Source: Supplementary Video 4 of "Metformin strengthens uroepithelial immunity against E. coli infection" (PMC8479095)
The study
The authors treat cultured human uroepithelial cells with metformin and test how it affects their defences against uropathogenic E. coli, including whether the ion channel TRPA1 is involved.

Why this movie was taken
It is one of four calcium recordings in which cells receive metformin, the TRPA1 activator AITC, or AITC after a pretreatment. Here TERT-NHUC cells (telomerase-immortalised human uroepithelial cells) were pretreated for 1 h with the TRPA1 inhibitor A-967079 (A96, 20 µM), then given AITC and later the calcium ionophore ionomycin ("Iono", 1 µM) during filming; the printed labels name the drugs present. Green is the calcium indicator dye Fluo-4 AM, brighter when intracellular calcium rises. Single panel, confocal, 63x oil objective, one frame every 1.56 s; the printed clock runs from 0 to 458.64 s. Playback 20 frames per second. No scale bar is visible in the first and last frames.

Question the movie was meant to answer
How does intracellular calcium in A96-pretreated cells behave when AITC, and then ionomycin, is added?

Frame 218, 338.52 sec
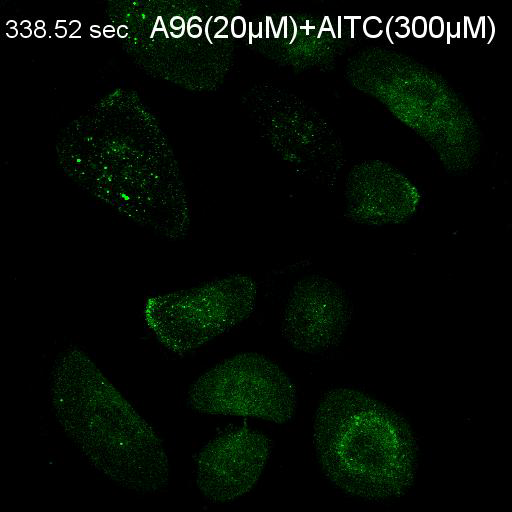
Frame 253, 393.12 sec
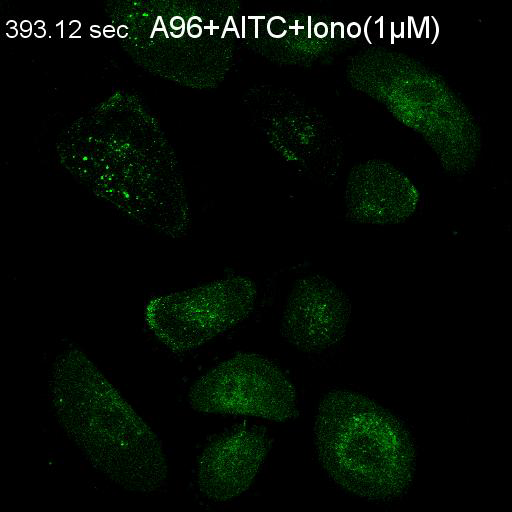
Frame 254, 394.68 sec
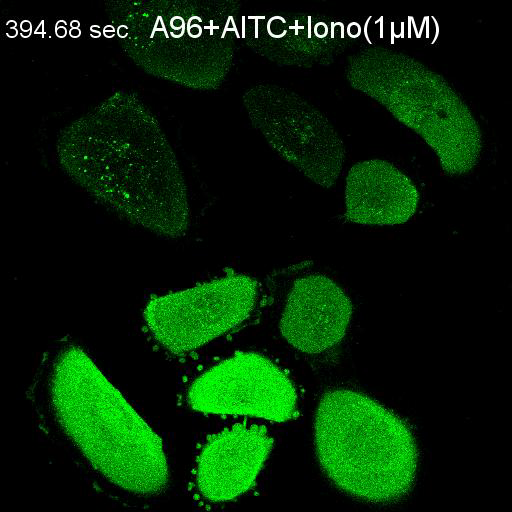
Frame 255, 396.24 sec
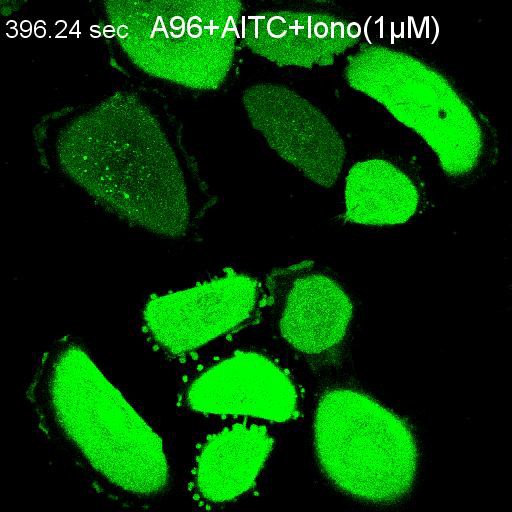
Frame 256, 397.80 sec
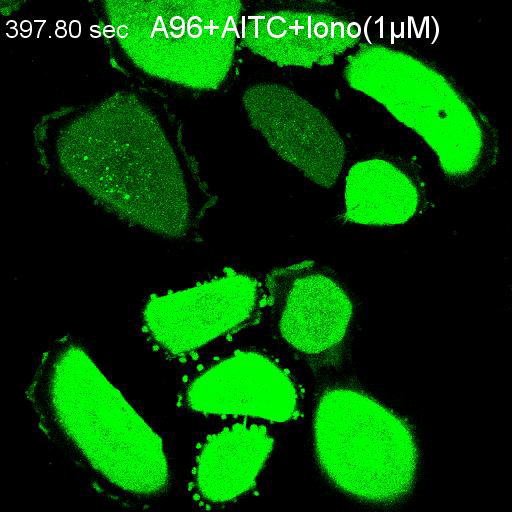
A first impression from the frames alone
Membrane knobs form in AITC before ionomycin, in only some cells. Seen: dim knobs appear from about 310–318 s and multiply by about 350 s, well before the 388 s ionomycin label; ionomycin then makes them conspicuous by brightening their dye. The egg-shaped cell also gained calcium in AITC yet shows almost none, so the modest calcium rise alone does not predict them. Inference: AITC, an electrophile, may weaken cortex–membrane attachment through cytoskeletal thiols, or daughters late in cytokinesis may have an easily detached cortex. A viewer judging from the bright frames would wrongly blame ionomycin.

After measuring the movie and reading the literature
Some bladder cells bleb in AITC before ionomycin
In one recording, 3 of 11 scored bladder-lining cells clearly grew small surface bubbles 37 to 111 seconds after the dose of the mustard-oil compound AITC was raised to 300 µM, before the calcium ionophore that later made the bubbles obvious; the cause was not tested.

The knobs are real and precede ionomycin, but in few cells. Of 11 scored cells, three clearly gain them in AITC: the angular cell (11 of 22 later knob sites already newly bright), the upper daughter (7 of 14) and the lower daughter (7 of 10). The other eight gain 0-2 each. AITC rises to 300 µM at 271 s and calcium from about 285 s. At about 305 s a bulge swells beside the bridge of the lower daughter, more than twentyfold in about four frames, and has gone about 40 s later: bleb-like behaviour. Of 27 late knobs, 21 have an onset between 309 and 382 s, median 353 s. A fixed detector in the daughters goes from 0-1, even with early frames brightened, to 12. The angular cell is weaker by that test, 1-2 to 2-4. Ionomycin comes at 394.7 s.

Calcium rise did not predict knobs (rho 0.26, p 0.54), but eight units cannot exclude it. Margins of dim cells fall below the black level, so absences are uncertain.

The other movies give mixed support. After ionomycin, beads per 100 pixels of edge are 0.29-0.61 here, 0.26-0.50 with AITC alone at comparable thresholds, 0.11-0.26 with metformin plus AITC, and 0.02-0.19 without AITC. Before ionomycin, a rise was measurable with AITC alone at two of three thresholds and not with metformin plus AITC; the field without AITC drifted up at one threshold. There is one field per condition.

What is seen: timing, inflation, retraction, and selectivity in one movie. What is untested: that AITC is the cause (no vehicle or A96-only recording), that TRPA1 is not needed, and any route through thiols, actin or microtubules. I favour an isothiocyanate effect at about 60%; gradual stress and calcium are the main rivals. Two of the three cells are bridged daughters, but the third has no visible bridge.

I found no mention of shape or blebs in the text and supplement. Fig. S2, which plots these calcium traces, could not be opened; its legend describes intensity averages only. The nearest paper I opened already shows AITC causing microtubule loss and blebs in rat bladder cancer cells by 35 min, and a relative blebs endothelial cells by 15 min. What remains new is a faster example in non-tumour human cells under A96, with calcium in the same cells, and a warning that the bright final frames point at the wrong drug for the first knobs. The deciding test is vehicle, A96 alone, and AITC with and without calcium buffering, with a membrane label.

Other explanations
1. Ionomycin as origin of the early knobs: excluded by timing; it may add or enlarge later ones, and ionomycin-driven actin damage and shedding is published. 3%.
2. Unmasking by the Fluo-4 rise: against in the daughters (1.3x brightening finds 0-1; bridge knob rises over 20-fold and vanishes); not excluded for dim skirts elsewhere. 5%.
3. Calcium rise (residual TRPA1 or stores) as cause: timing fits (285 s, then 305 s); rho 0.26, p 0.54, n = 8 cannot exclude it. 15%.
4. Gradual retraction, light, A96 or bath stress, independent of AITC: edges shrink from the start and movie 1 beads drift up at one threshold; no A96-only control. 17%.
5. Late cytokinesis: two of the three knobbed cells are bridged daughters, so a contribution is possible, but the angular cell has no visible bridge. Not testable with one pair.

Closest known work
Nearest, opened: PMC4303138. 25 µM AITC on rat bladder cancer AY-27 cells: microtubules lost by 15 min, blebs by 35 min, faster at 50 µM isothiocyanate; read as apoptotic. Same compound and organ. Left as new: immortalised non-tumour human cells, A96 present, 300 µM, onset within 37-111 s, and calcium recorded in the same cells.
PMC6000881 (opened): PEITC 10 µM, HUVEC, blebbing shown at 15 and 120 min.
PMC6733836 (opened): silver, a sulfhydryl reagent, gives irreversible blebs that need calcium in U251 cells; says sulfhydryl reagents as a class cause blebbing. The calcium need favours rival 3.
PMC3734051 (opened): AITC lowers F-actin in leukaemia cells.
PMC3918691 (opened): ionomycin disrupts actin and releases microparticles.
PMC7339229 (abstract only): microtubule loss causes endothelial blebbing through Rho/ROCK.

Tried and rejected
Low-threshold spots, knob-position LoG (main movie) and movie 2/3 spot counts (about 200 before the dose) were dominated by granules and compression blocks, and show no usable rise. A check in movie 2 did rise (18% to 50% of 34 later knob positions, random ring 6-8%), in movie 3 hardly (23% to 29%), in movie 1 not (69% to 69% of 13). Ring brightness mixes retraction with knobs. The bead count misses many attached knobs, so it is a lower bound. Late cytokinesis as a general rule was dropped.

